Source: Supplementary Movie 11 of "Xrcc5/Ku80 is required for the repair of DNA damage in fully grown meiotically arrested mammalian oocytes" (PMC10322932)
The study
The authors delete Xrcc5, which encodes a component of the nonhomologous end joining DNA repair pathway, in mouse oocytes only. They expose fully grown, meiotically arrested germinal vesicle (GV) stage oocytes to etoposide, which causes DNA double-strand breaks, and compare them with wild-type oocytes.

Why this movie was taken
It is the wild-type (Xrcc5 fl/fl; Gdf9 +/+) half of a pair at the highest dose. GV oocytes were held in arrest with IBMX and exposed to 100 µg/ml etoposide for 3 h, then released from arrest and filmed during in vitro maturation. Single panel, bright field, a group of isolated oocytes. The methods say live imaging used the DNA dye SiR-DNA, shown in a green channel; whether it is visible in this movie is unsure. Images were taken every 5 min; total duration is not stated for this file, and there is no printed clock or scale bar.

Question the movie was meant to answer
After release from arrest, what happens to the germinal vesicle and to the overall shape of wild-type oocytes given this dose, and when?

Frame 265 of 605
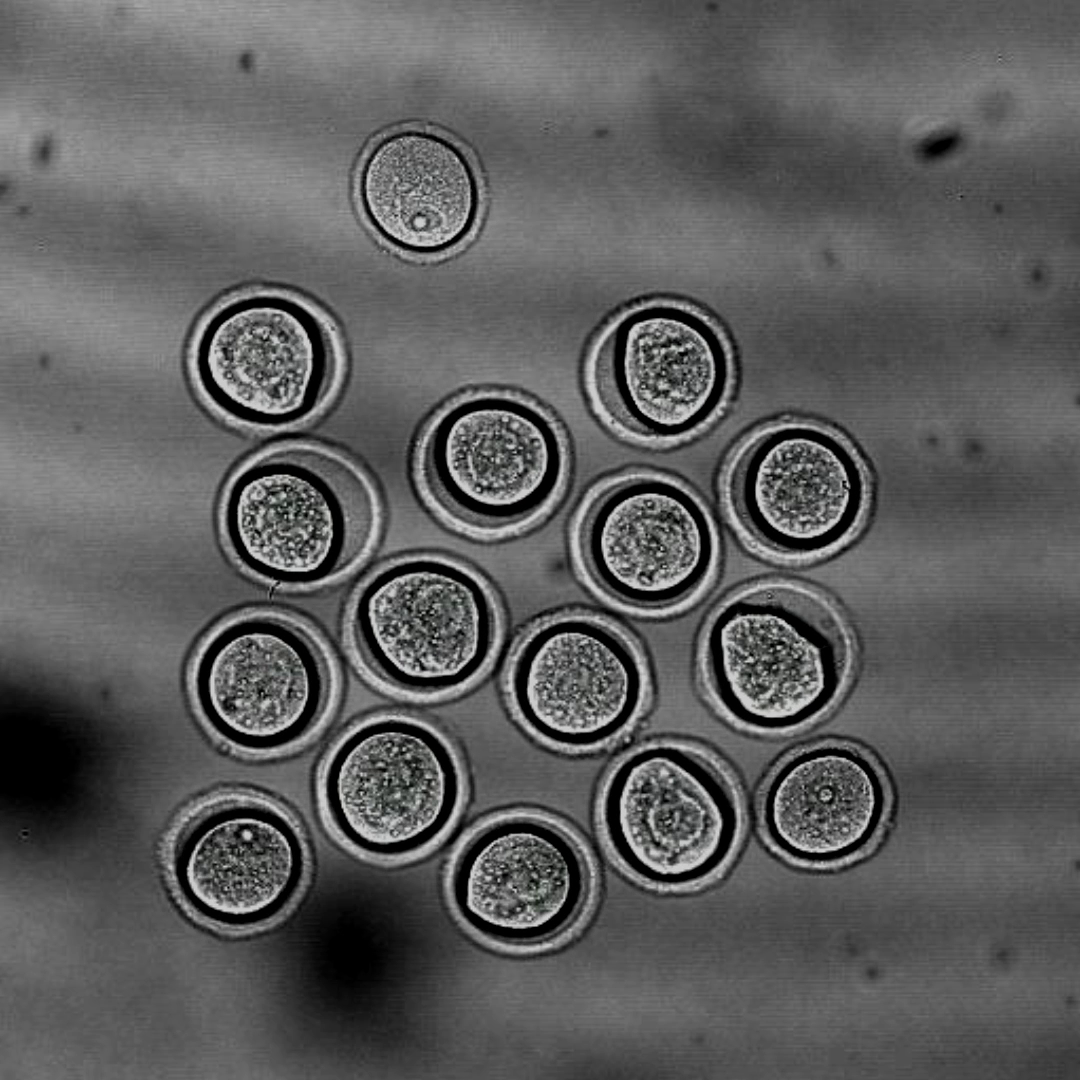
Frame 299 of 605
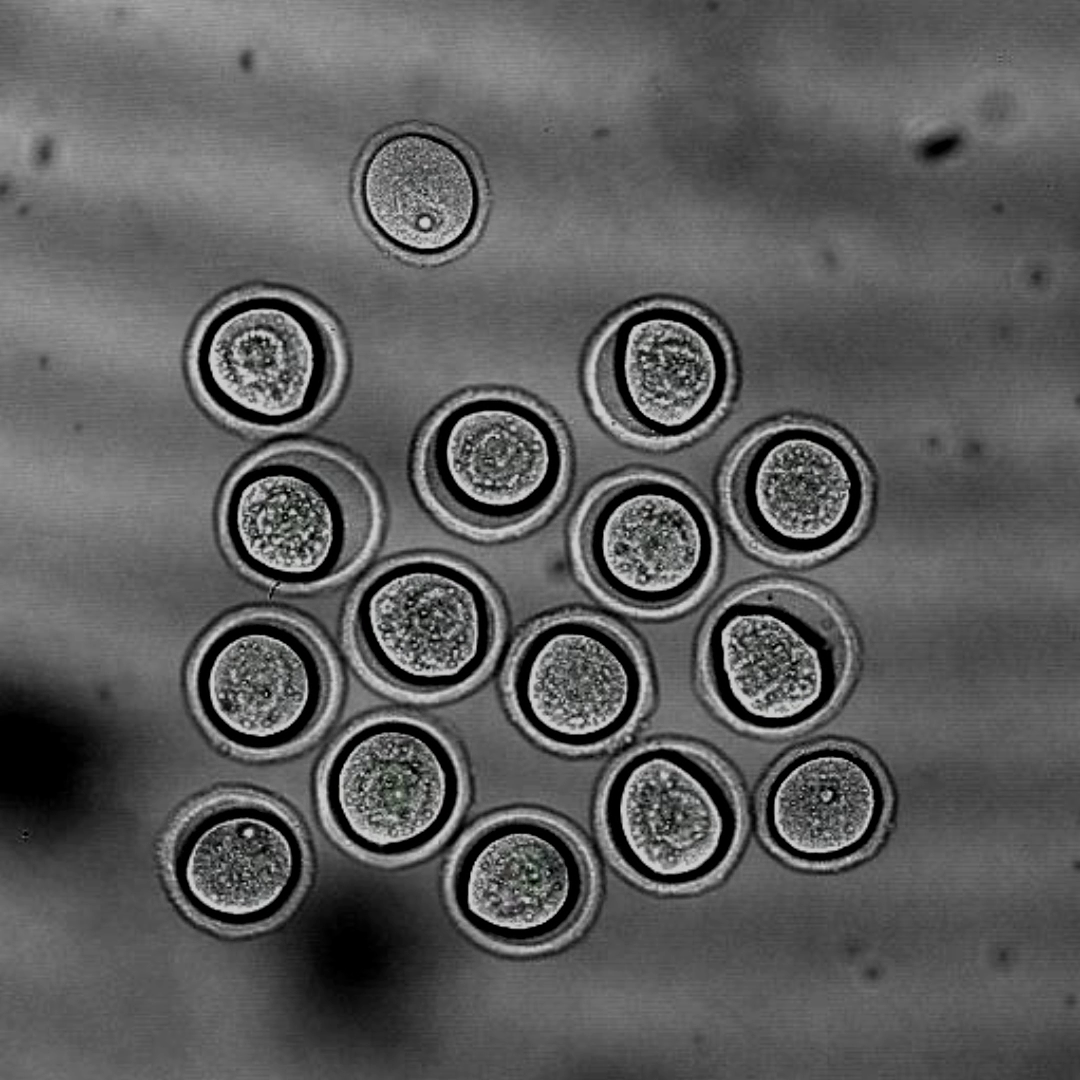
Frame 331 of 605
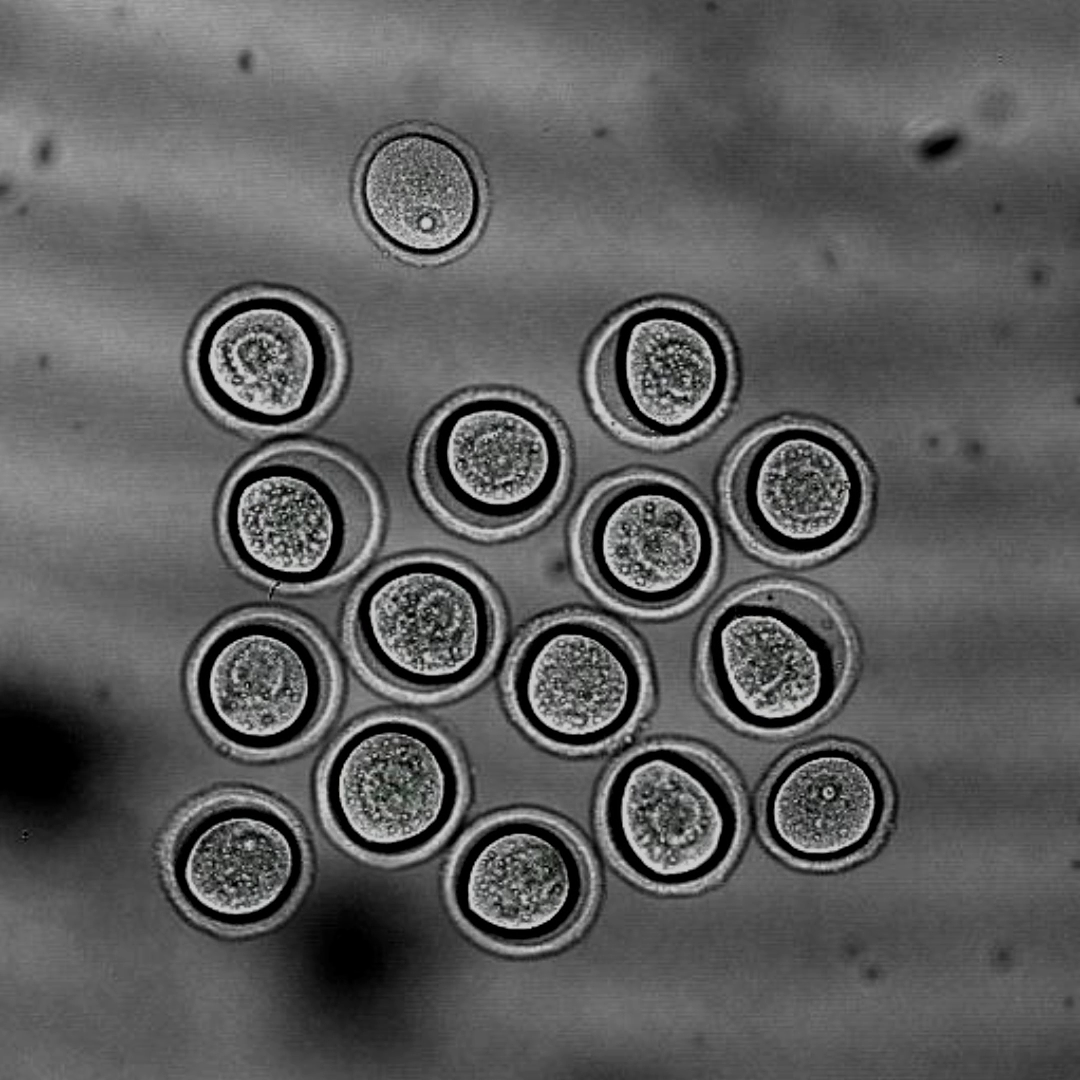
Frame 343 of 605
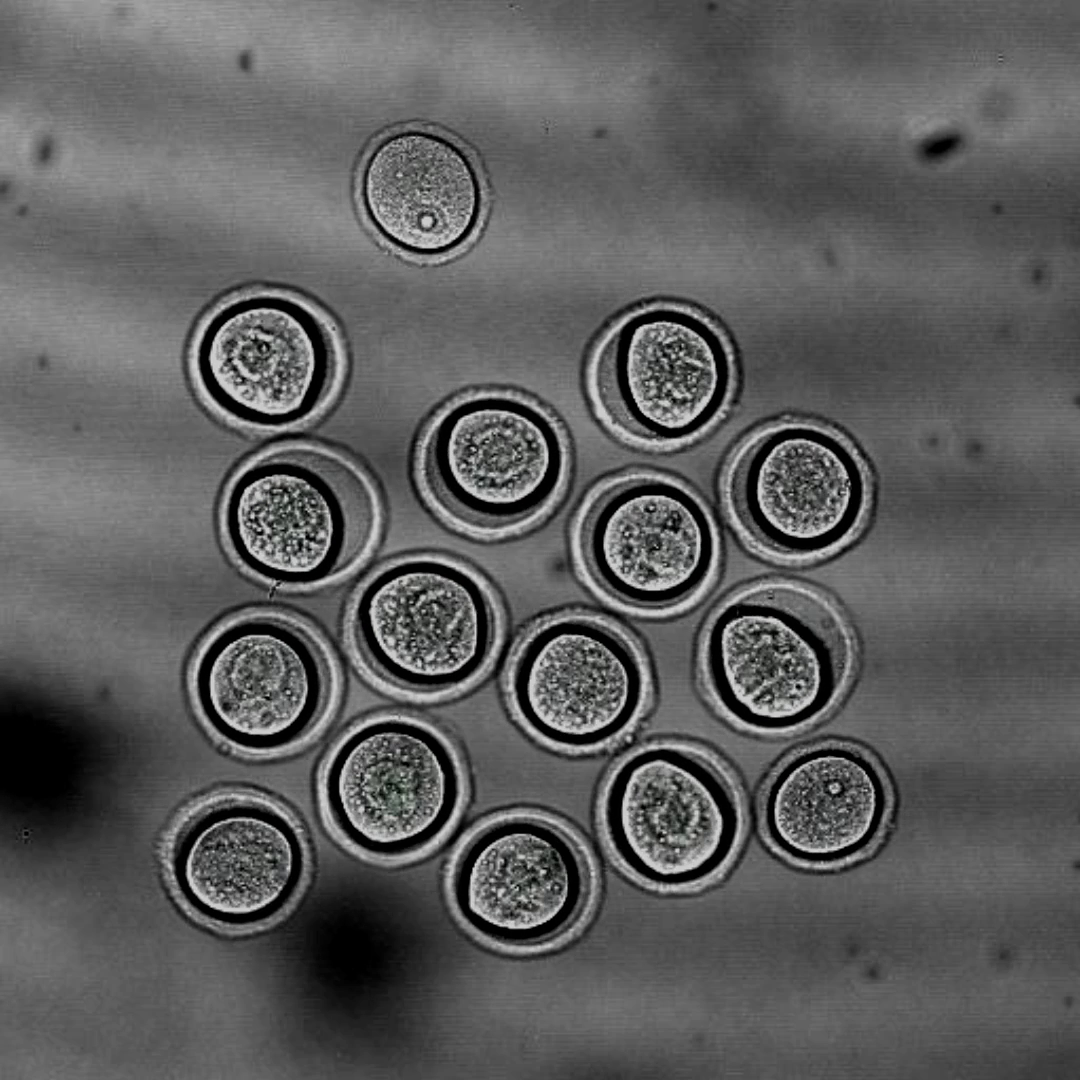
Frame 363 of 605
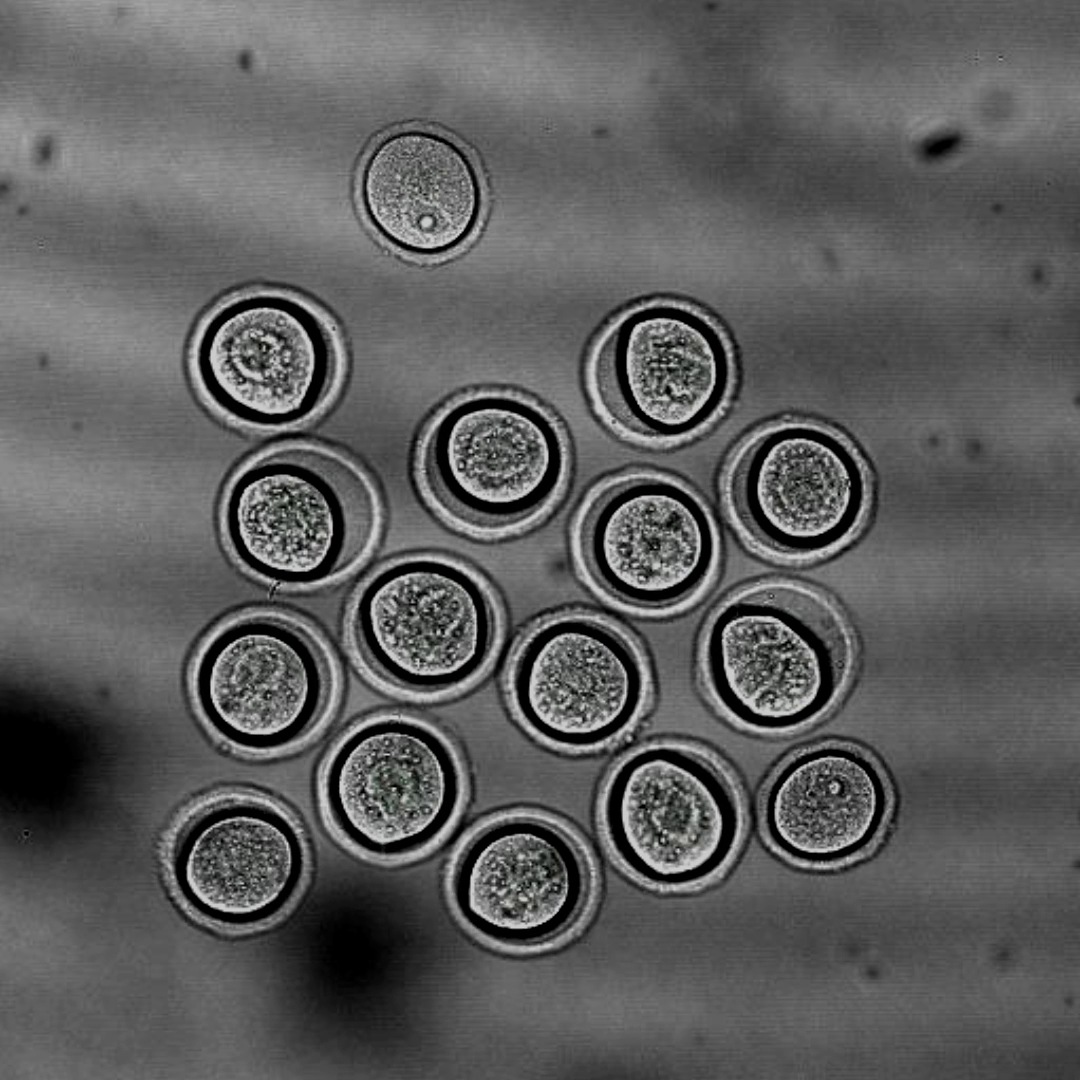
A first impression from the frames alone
Granules pass from central rings to parallel streaks to scatter, as if a cytoplasmic programme continues without division. The notes treat rings and streaks as random turnover, but across the whole movie they look ordered. The angular lower-right cell has a central ring from about frame 222 to 395, streaks at about 409-467, then scattered granules. The upper-left cell has a ring from about 299 to 395, an oval set of lines at about 415-435, lengthwise streaks to about 494, then loose clusters. The lower-centre and left-edge cells show upright streaks at about 392-477 and 477-549. On the estimated 15 min spacing, the ring-to-streak switch falls near the time untreated oocytes divide. In other work ER and mitochondria surround the meiosis I spindle. My inference is that organelles follow a spindle that elongates, or an actin or microtubule network that changes on a timer although anaphase is blocked. Few cells and flickering patterns keep this tentative.

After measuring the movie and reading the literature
Granule rings in damaged eggs, order not fixed
In 5 of 13 mouse eggs with badly damaged DNA, granules form a lasting ring, probably around the division apparatus; undamaged eggs do this too, and only 3 of the 13 pass from ring to lines to scatter, so a fixed cytoplasmic timetable is not shown.

Two tests that the claim needs are missing: no marker shows the spindle or organelles here, and the order was neither scored blind nor tested by time shuffling. The one available check, faint green signal against ring centre, matched one cell for a few images and missed others.

What is seen is narrower than first written. In 5 of 13 wild-type oocytes that lost their nucleus early, granules form a lasting ring; 7 of 13 show three or more successive line images. Two oocytes that keep their nucleus pass neither threshold after frame 210 (0 of 76 images), nor does a late oocyte before breakdown (0 of 11), against 9.3% ring and 15.0% line in 494 images. The controls are only three cells, and median scores barely differ.

The order is weak. Three of 13 cells go from ring to lines to scatter, one with a brief return to ring. Two contradict it: the centre cell returns to a ring, and the bottom cell forms its strongest ring near the end. Eight have no sustained ring, including the named left-edge and lower-centre cells, which show lines. Ring onset ranges from about frame 207 to 495 in cells whose nuclei broke down by frame 53. Lines come later in 4 of 5 scorable cells, 2 of 4 untreated and 0 of 2 Ku80-deficient.

The probable cause is the known shell of ER and mitochondria around the meiosis I spindle. Sustained rings also occur in 4 of 12 untreated and 3 of 19 Ku80-deficient oocytes, so they need neither damage nor Ku80. A late oocyte forms an arc only after its own late breakdown. Published imaging shows the shell in undamaged oocytes. Evidence against a simple march to the cortex: rings shrink and move outward clearly in 2 of 5 cells, but one moves inward and one is static. Only 1 of 4 untreated cells with sustained rings divides in the file. Turning of the shell would explain rings returning from lines, but is untested.

The paper does not discuss granules, though its figures show a dye shell around a clear zone at lower doses and an off-centre spindle at this dose.

So organelles probably gather around a spindle in some arrested oocytes, as the first reader partly inferred; a separate timer is not shown. What may be new is only the long reshaping during damage arrest, which tubulin and mitochondrial markers in 3D would test.

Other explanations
1. Division-independent programme in fixed order (about 10%). For: 3 of 13 cells fit; lines later in 4 of 5. Against: 2 of 13 contradict, 8 of 13 lack a sustained ring, ring onset spans f207-495 in cells with GVBD by f53, and no repeat of order in movies 1 or 12.
2. Random granule texture (about 8%). For: medians hardly differ from controls, most cells lack rings. Against: bouts of up to about 14 successive images; 0/87 in controls.
3. Focus, raster or compression artefact (about 4%). For: one plane, horizontal banding. Against: neighbours change independently, line angles vary, controls negative. The top control is paler and optically different, which weakens this.
4. Actin or microtubule change apart from a spindle (about 3%): no marker tests it.

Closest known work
Nearest: PMC6959240, opened at passages. After GVBD, mitochondria gather around the forming MI spindle over 2-3 h, outside ER-like vesicles, with DIC time-lapse. Same: perispindle shell. Left as new: only rings and line-ring changes over many hours in DNA-damaged oocytes that do not divide.
PMC3637269, opened at passages: the ER forms a dense ring around the MI spindle and follows it to the cortex. Differs: no DNA damage.
PMC4667640, opened at passages: etoposide-treated MI oocytes have normal spindle length and width. Differs: no organelle course in what I read.
PMC5665484, opened, no match for organelle or migration terms; abstract in a check: DNA-damage MI arrest by the spindle checkpoint.
PMC6168559, abstract only: spindle relocation before anaphase in normal oocytes.

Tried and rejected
Green excess as a chromosome marker: blocky chroma, matched one cell briefly and missed others. Structure-tensor coherence: nucleus-intact cells reach 0.21-0.22, like many post-GVBD cells. First crops were offset by the title strip. The ring filter fires on the germinal vesicle of the top oocyte before about f205 and misses the large late arc in (83,325). The line filter also responds to ring arcs. No clock: 59 images over the 16 h of Fig 3A would be about 16 min each, so times stay in frames.

